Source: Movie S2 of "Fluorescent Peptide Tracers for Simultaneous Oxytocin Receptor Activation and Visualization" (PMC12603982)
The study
The authors make fluorescent peptides derived from the hormone oxytocin, by joining a modified oxytocin to a dye through a linker, and test them as imaging tools for the human oxytocin receptor, a G protein-coupled receptor.

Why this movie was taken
To test one of these peptides, tracer 11, in living cells in real time. The cells are HEK293 stably overexpressing human oxytocin receptor with GFP fused to its C-terminus. Green is the receptor-GFP; red is the Cy3 dye on the tracer; overlap looks yellow. Single panel, ZEISS Lattice SIM microscope. Tracer was given during acquisition, at 100 nM (Movie S2, 14 min) or 10 nM (Movie S1, 17 min). The file has 59 frames; no clock is printed and the exact frame interval and moment of addition are not stated. Scale bar 10 µm.

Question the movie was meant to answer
After the tracer is given, what happens over time to the receptor signal, the tracer signal and the cells themselves?

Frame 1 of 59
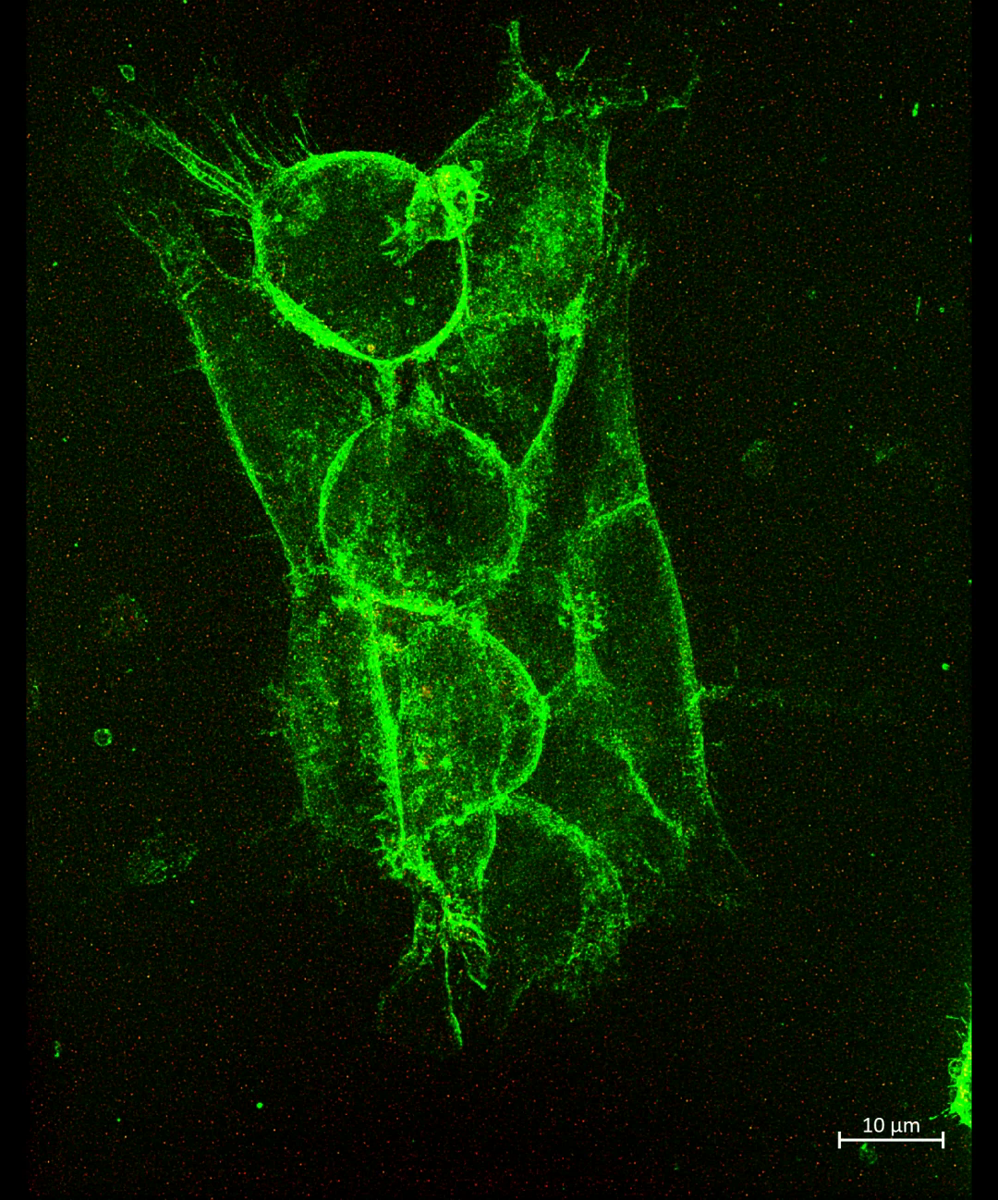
These HEK293 cells have most of their oxytocin receptor at the cell surface, with little or no tracer on them yet. Receptor-GFP traces the plasma membranes of a tightly packed cluster, brightest where neighbouring membranes meet and where membrane is seen edge-on or folded, as in a ruffled flap on the upper rounded cell. It also fills fine protrusions at the cluster's margins, probably filopodia and retraction fibres. The cell interiors are dim, with patchy signal and small puncta that may be receptor in transit or membrane on the upper or lower surface.

The oxytocin receptor spans the membrane seven times, binding hormone outside and signalling inside, mainly through Gq to phospholipase C and calcium. In other work, agonist-bound receptor is phosphorylated, recruits β-arrestin and is internalised largely through clathrin-coated pits. GFP sits on the cytosolic tail, so it should keep reporting the receptor if it enters endosomes, while a bound tracer would ride inside the vesicle.

Cy3 signal is mostly detector speckle, but it is about twice as dense over the cells as over empty glass, with a very faint trace of the receptor-rich membranes and a few warmer spots in the lower cell. That excess could be GFP bleed-through, autofluorescence or the first bound tracer. The experiment now asks whether tracer labels receptor-bearing membrane, how fast, and whether it drives receptor inward and alters the cells.

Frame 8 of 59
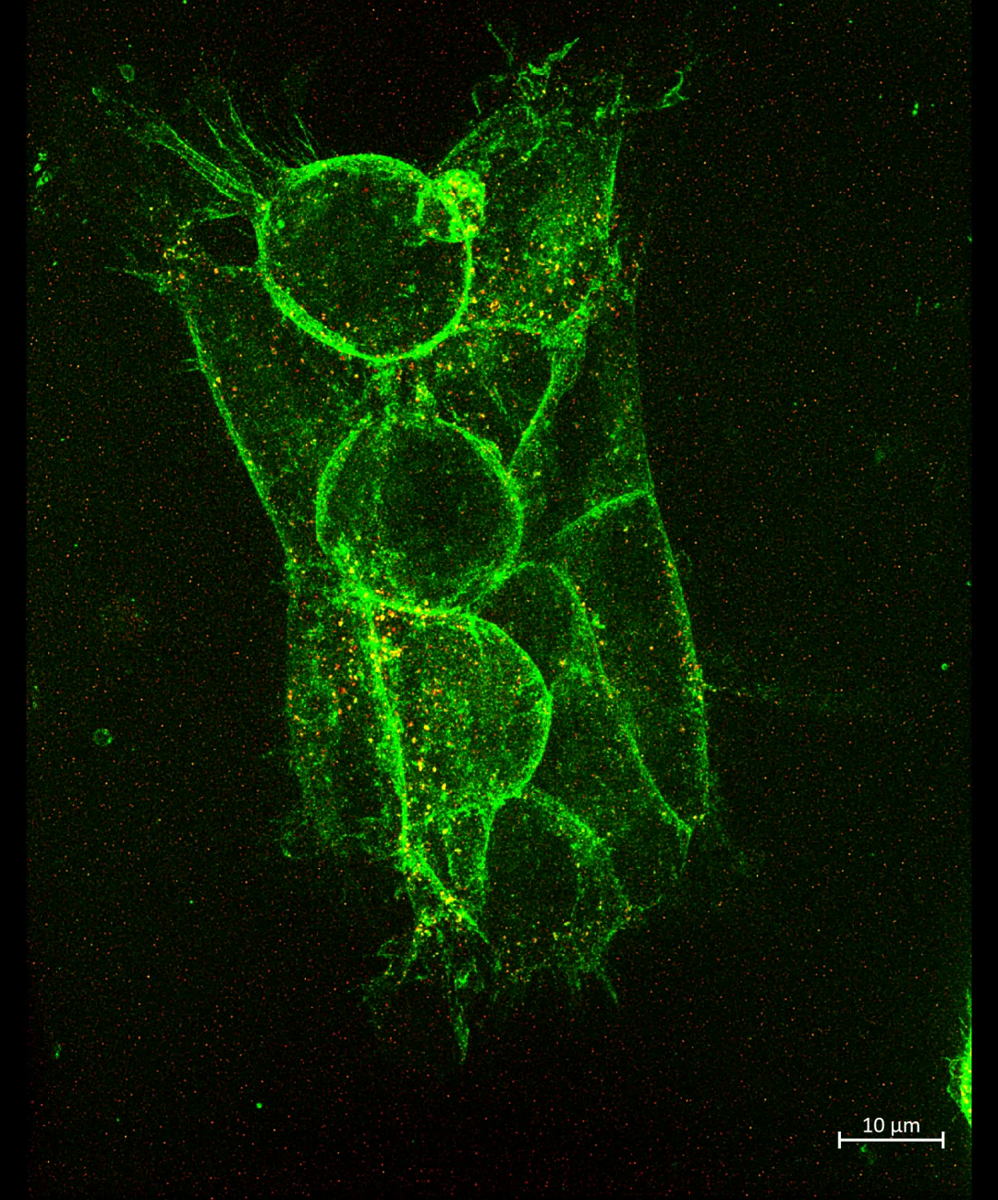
Tracer has reached the cells and is gathering in receptor-bearing puncta, the pattern expected if bound receptor is being clustered and internalised. Cy3 spots multiply from the very first frames, roughly doubling in number and growing brighter by now, especially in the lower cell and its left neighbour, along their shared border, and in the spread upper cell. Most of the brightest coincide with receptor-GFP, while the empty glass gains no spots. With no flat start to the rise, the first warm spots may have been the earliest tracer.

Cy3 still draws no bright continuous outline: the faint membrane trace strengthens by only about a third. Dispersed bound tracer is probably too dim until clathrin-coated pits or early endosomes concentrate it. These frames cannot separate surface clusters from vesicles just inside. Most receptor remains at the plasma membrane, so only a fraction has been redistributed.

The cells stay intact, but ruffled borders are smoothing: the fingered flap on the upper rounded cell draws in its projections and condenses, and folds on the middle rounded cell fade. This is probably actin-driven membrane remodelling, though a small focus shift could also contribute.

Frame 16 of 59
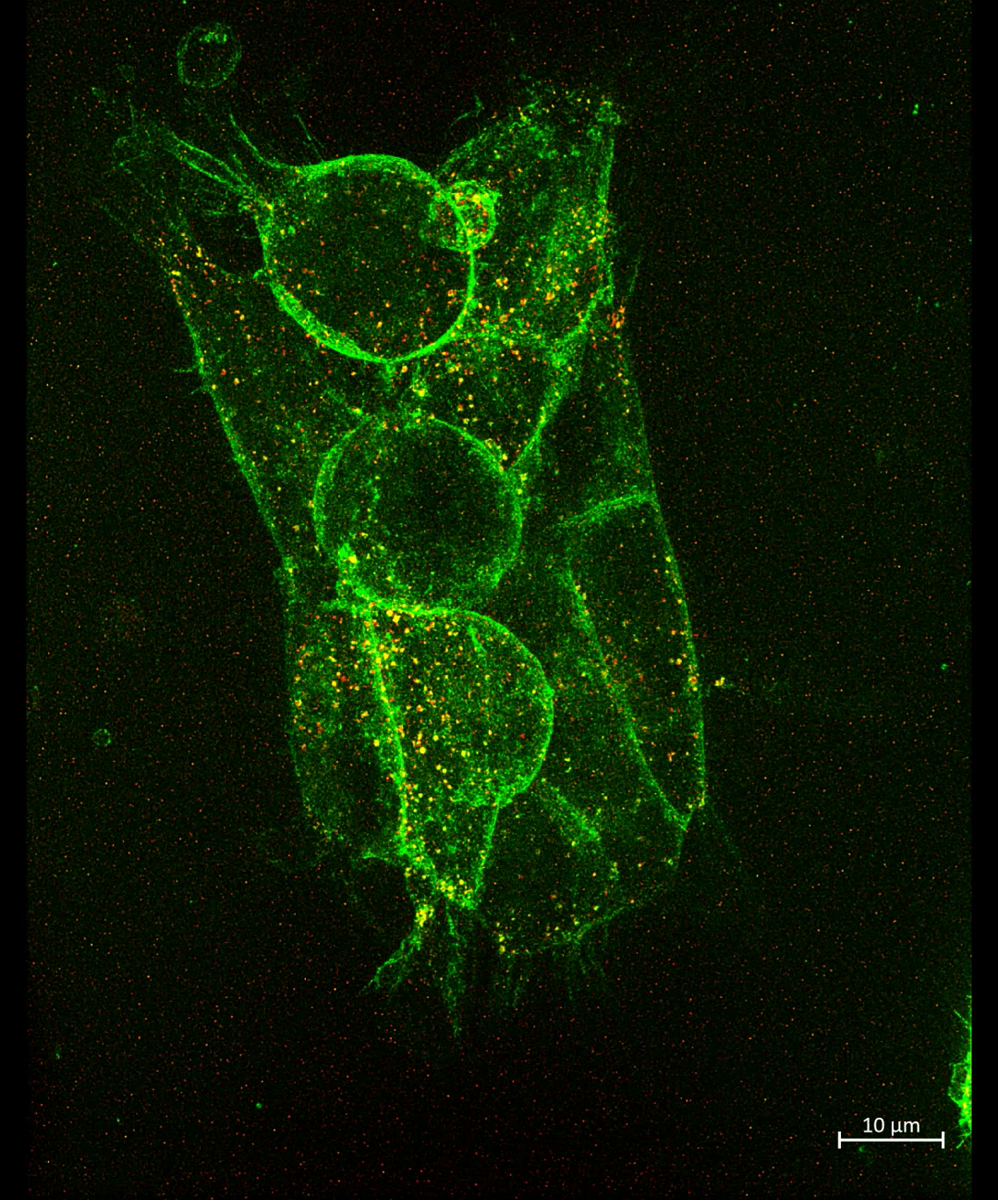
Receptor internalisation is now spreading through most of the cluster, and tracer appears to be moving into endosomes with its receptor. Cy3 puncta grow brighter and new spots line the right-hand cell's edge, but their number already levels off within the interval. Receptor-GFP in the brightest puncta keeps rising while the cells' total GFP falls, supporting travel as a complex. In a ruffled fold between the middle rounded cell and its upper neighbour, a tiny receptor-lined ring takes shape. A ring born in a ruffle suggests a macropinosome, which forms when ruffles fold back on the membrane (PMC2966440), rather than a coated pit.

Receptor-GFP thins along several borders, but receptor-bearing flecks stuck to the glass, which cannot internalise, fade at least as fast. Bleaching therefore explains much of the thinning, and most outlines persist.

The cluster is also contracting. The upper spread cell pulls its leading margin back several micrometres and loses its protrusions, the lower margins withdraw and leave retraction fibres, and the flap on the upper rounded cell becomes a smooth knob. This strengthens the case for actin remodelling, probably actomyosin tension, though receptor signalling as its cause remains a guess.

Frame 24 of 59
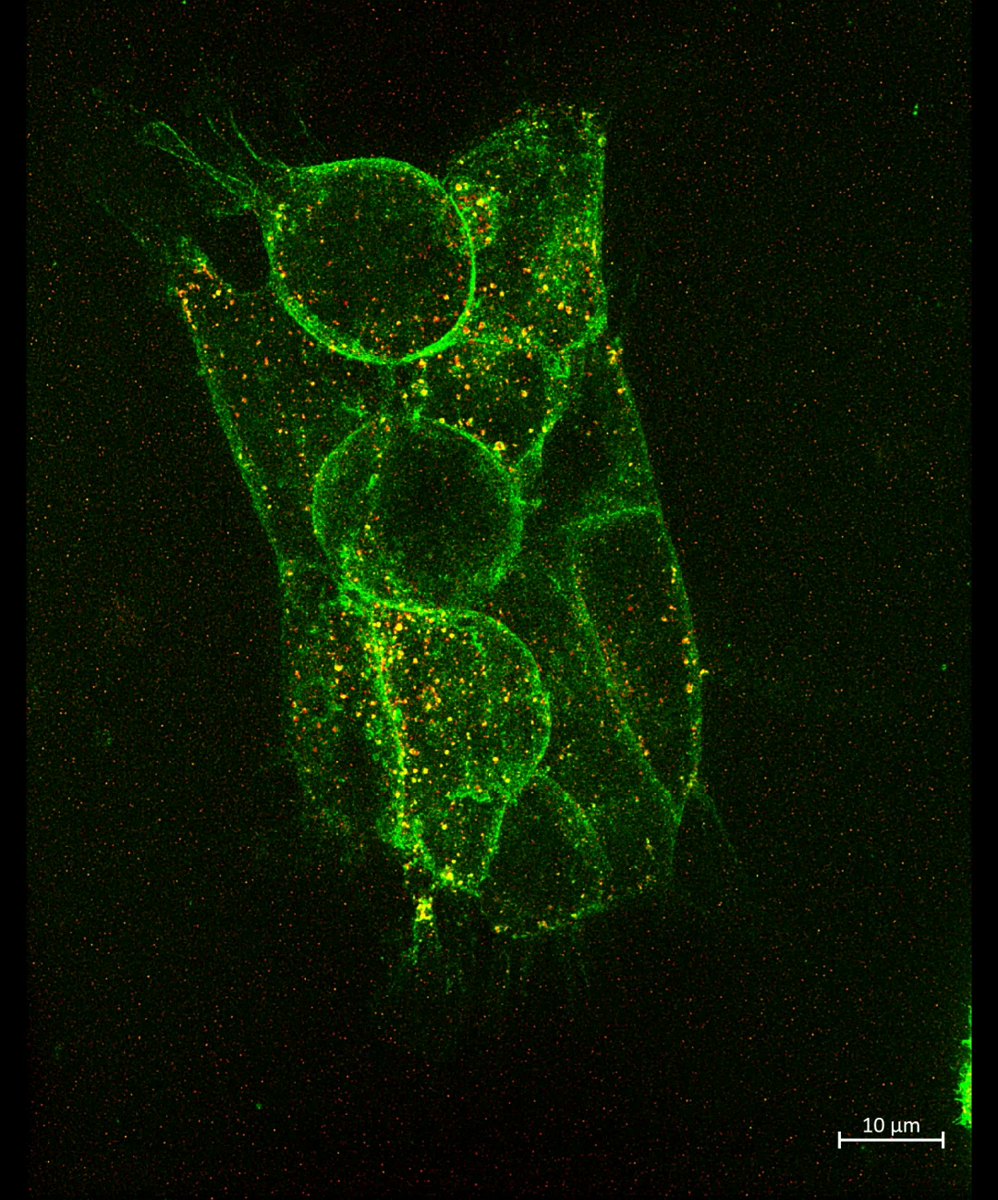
Uptake is reaching its ceiling: Cy3 puncta barely change in number or brightness, so new entry is roughly matched by loss, fusion or bleaching. Beside the middle rounded cell, the ring that took shape in the ruffled fold pulls free and sits in the neighbouring cytoplasm, about 0.9 µm across, with receptor-GFP and Cy3 both in its rim. A hollow vesicle with receptor in its limiting membrane is hard to explain as a flat surface cluster, so it strengthens the reading of internalisation. It is already this wide when it separates, which fits macropinosome-like closure better than stepwise fusion of small endosomes.

Receptor-GFP keeps fading at the surface, most clearly on the small rounded knob beside the upper rounded cell, whose outline weakens while its puncta stay bright. That local contrast favours some redistribution on top of bleaching, but a focus change could contribute.

The cells keep contracting along the cluster's long axis: the upper-left spread cell draws in its tip by about 2 µm, widening the gap beside the rounded cell, while the upper spread cell's margin and the lower lobe also withdraw. Gq- or Rho-driven actomyosin tension is a plausible cause; in other work RhoA–ROCK signalling rounds up HEK293 cells (PMC9504244). Phototoxicity remains possible.

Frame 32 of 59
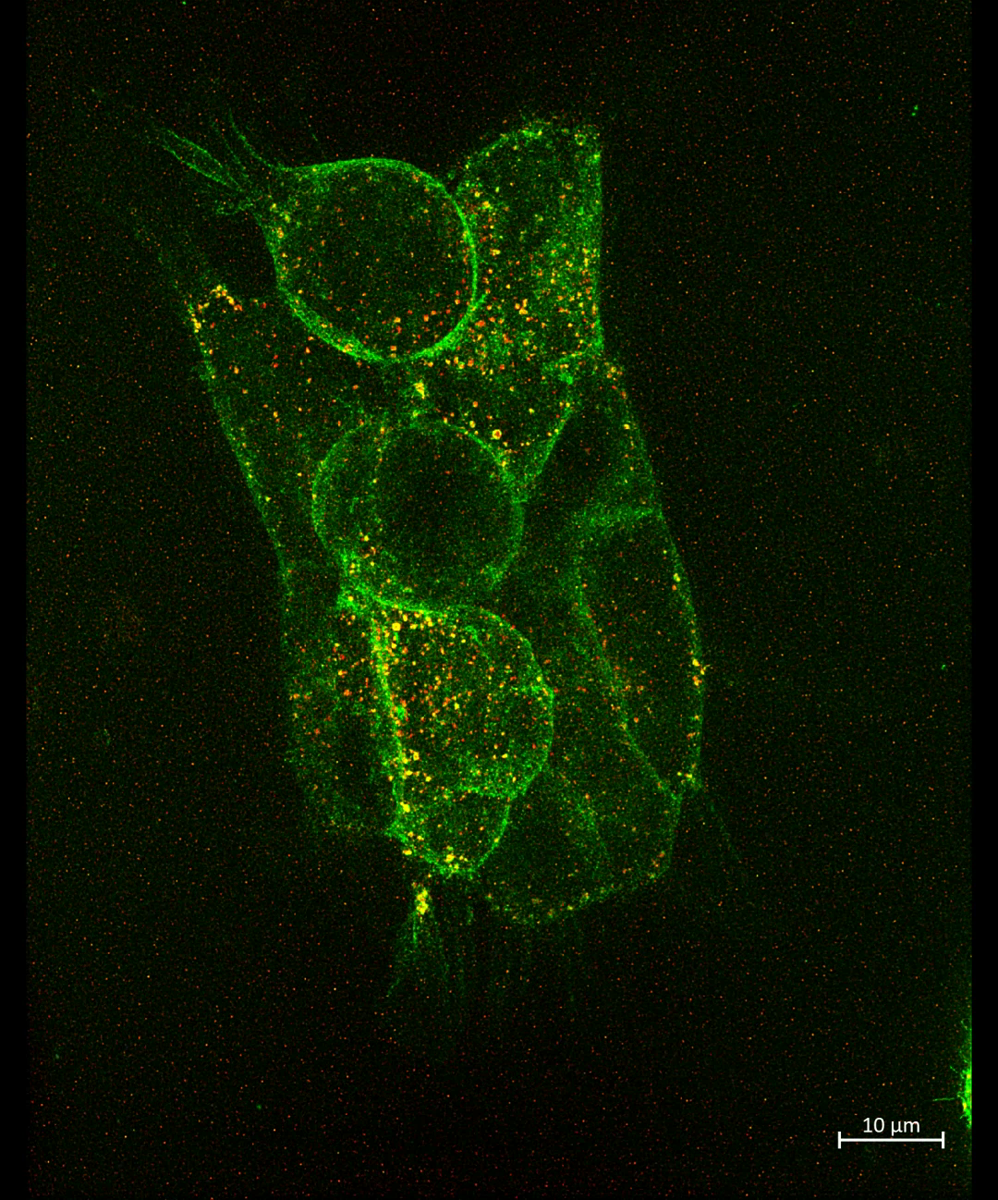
Receptor and tracer are now held in an established vesicle pool: Cy3 puncta stop increasing and begin a slight decline in number, without a general increase in size. The ring beside the middle rounded cell persists across the interval at about the same width. Receptor-GFP stays on its rim, whereas Cy3 increasingly fills its centre as well. Receptor held in the limiting membrane while tracer enters the lumen would fit release of ligand as the vesicle acidifies, but this is one vesicle, and swallowed fluid or small carriers lying over it could look the same. Sorting to recycling or lysosomes cannot be judged yet.

Receptor-GFP continues to thin around the middle rounded cell, while the upper rounded cell keeps a strong outline; focal height could account for that difference, and bleaching runs through both.

Contraction continues more slowly: the upper-left cell pulls its tip inward by another 2 µm or so, concentrating puncta there and leaving faint fibres, probably retraction fibres. The knob beside the upper rounded cell loses its outline, by resorption or by leaving focus. In the lower-right cell an inner arc blurs while the outer margin keeps withdrawing; the arc is probably where two cells overlap.

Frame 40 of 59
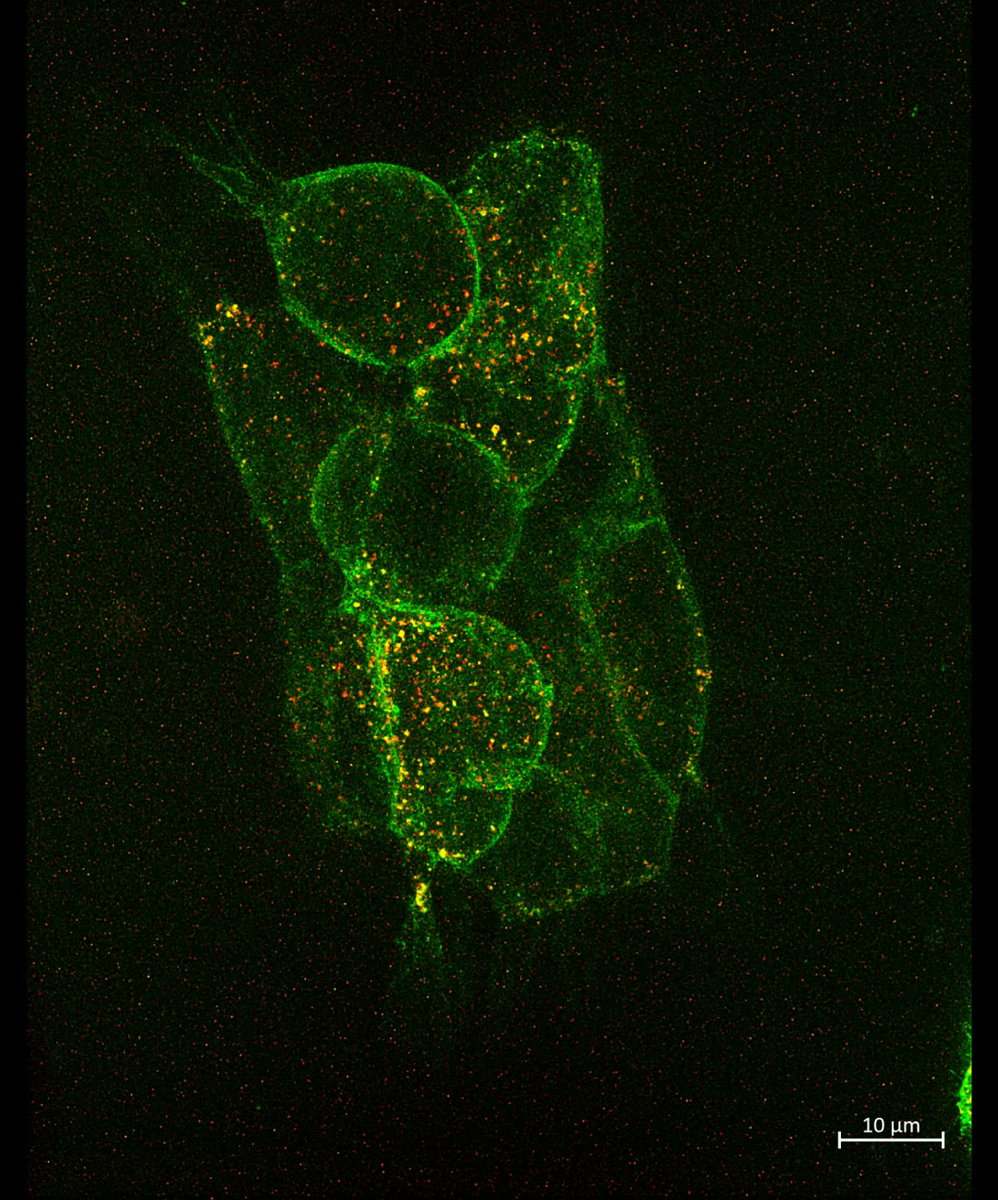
The internalised pool is now being held rather than expanded. Cy3 puncta stay abundant and mobile, declining only slightly in number, while many, especially in the upper-right spread cell, shift toward Cy3 with less receptor-GFP. The shift follows bleaching: GFP in the brightest puncta fades in step with the cells' total GFP, and receptor-bearing flecks on the glass fade too. Receptor and tracer therefore probably remain together in most puncta. In other work, oxytocin-internalised receptor returns to the surface of HEK293 cells by a Rab4/Rab5 route, shown over hours after agonist was washed out (PMC5021139). No membrane regains receptor here, as expected so early and with tracer still present, although bleaching could hide a little.

The large vesicle beside the middle rounded cell keeps receptor at its rim and Cy3 throughout for most of the interval, with small puncta touching it, then looks like a compact spot, through fusion, filling, remodelling or a slight focus change.

Contraction is running down: the upper-left tip draws in by about 1.5 µm, the lower-right margin hardly moves and fine fibres fade. The cells remain intact, without obvious blebbing.

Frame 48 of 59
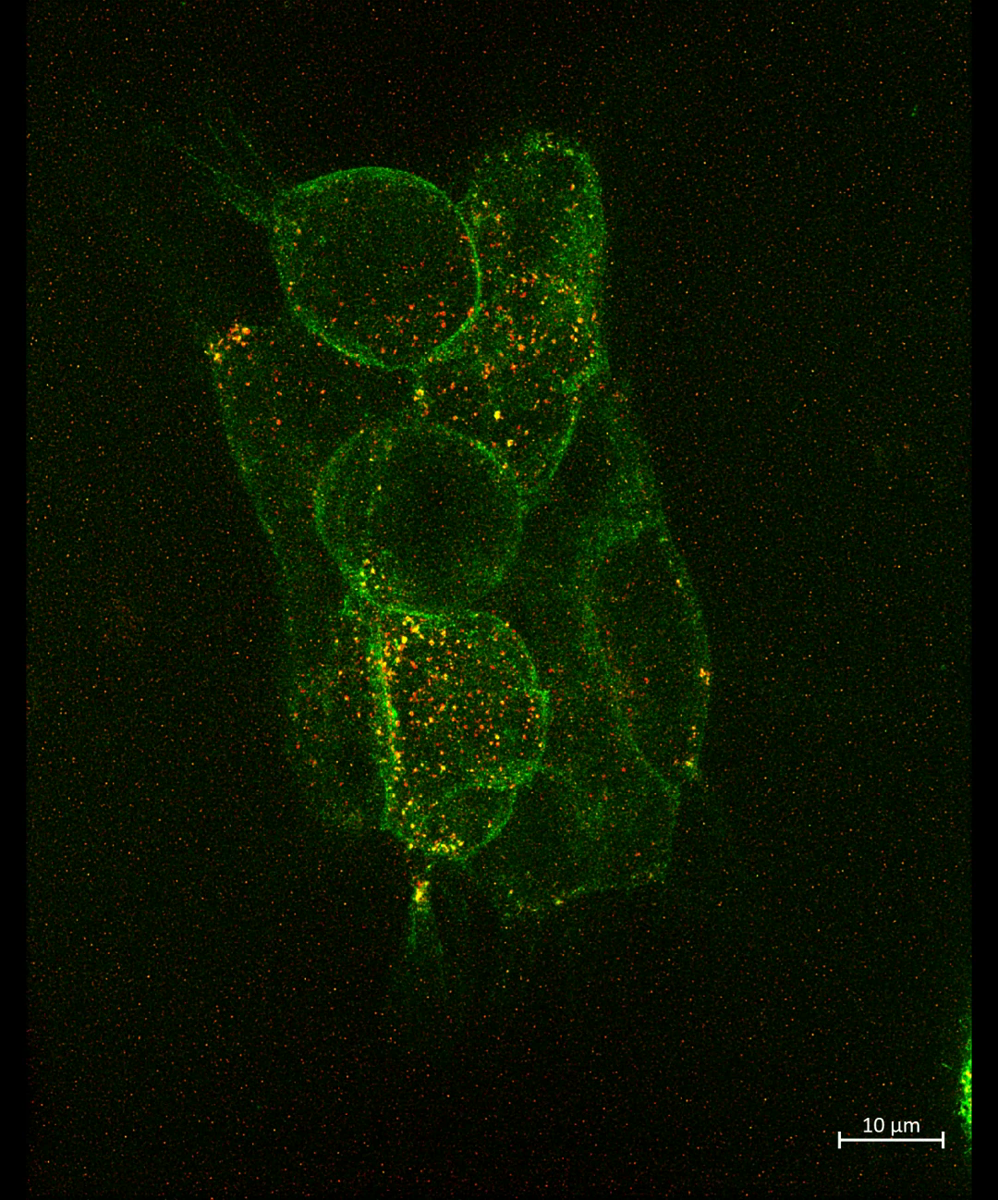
The endosomal pool is holding steady: tracer and receptor stay together in many puncta, with no sign of wholesale release, degradation or return to the surface. The lower cell remains densely filled, and its small basal lobe gains receptor- and Cy3-positive spots, through delivery of vesicles or their movement into focus. Near the middle rounded cell, the large endosome loses its clear ring shape and stays compact, while a second bright, dual-labelled body appears beside it and persists. Fusion of smaller carriers could build such a body, but transport into the focal plane is equally possible.

Receptor-GFP dims further across nearly all membranes, while Cy3 holds up better. Such uniform loss fits bleaching added to internalisation, so the growing Cy3 dominance of some puncta is weak evidence that ligand and receptor have separated.

The upper-left cell retracts its tip by roughly 2 µm, carrying the puncta cluster inward, probably by actomyosin contraction and loss of adhesion. Elsewhere cell shapes barely change, and the cells remain intact.

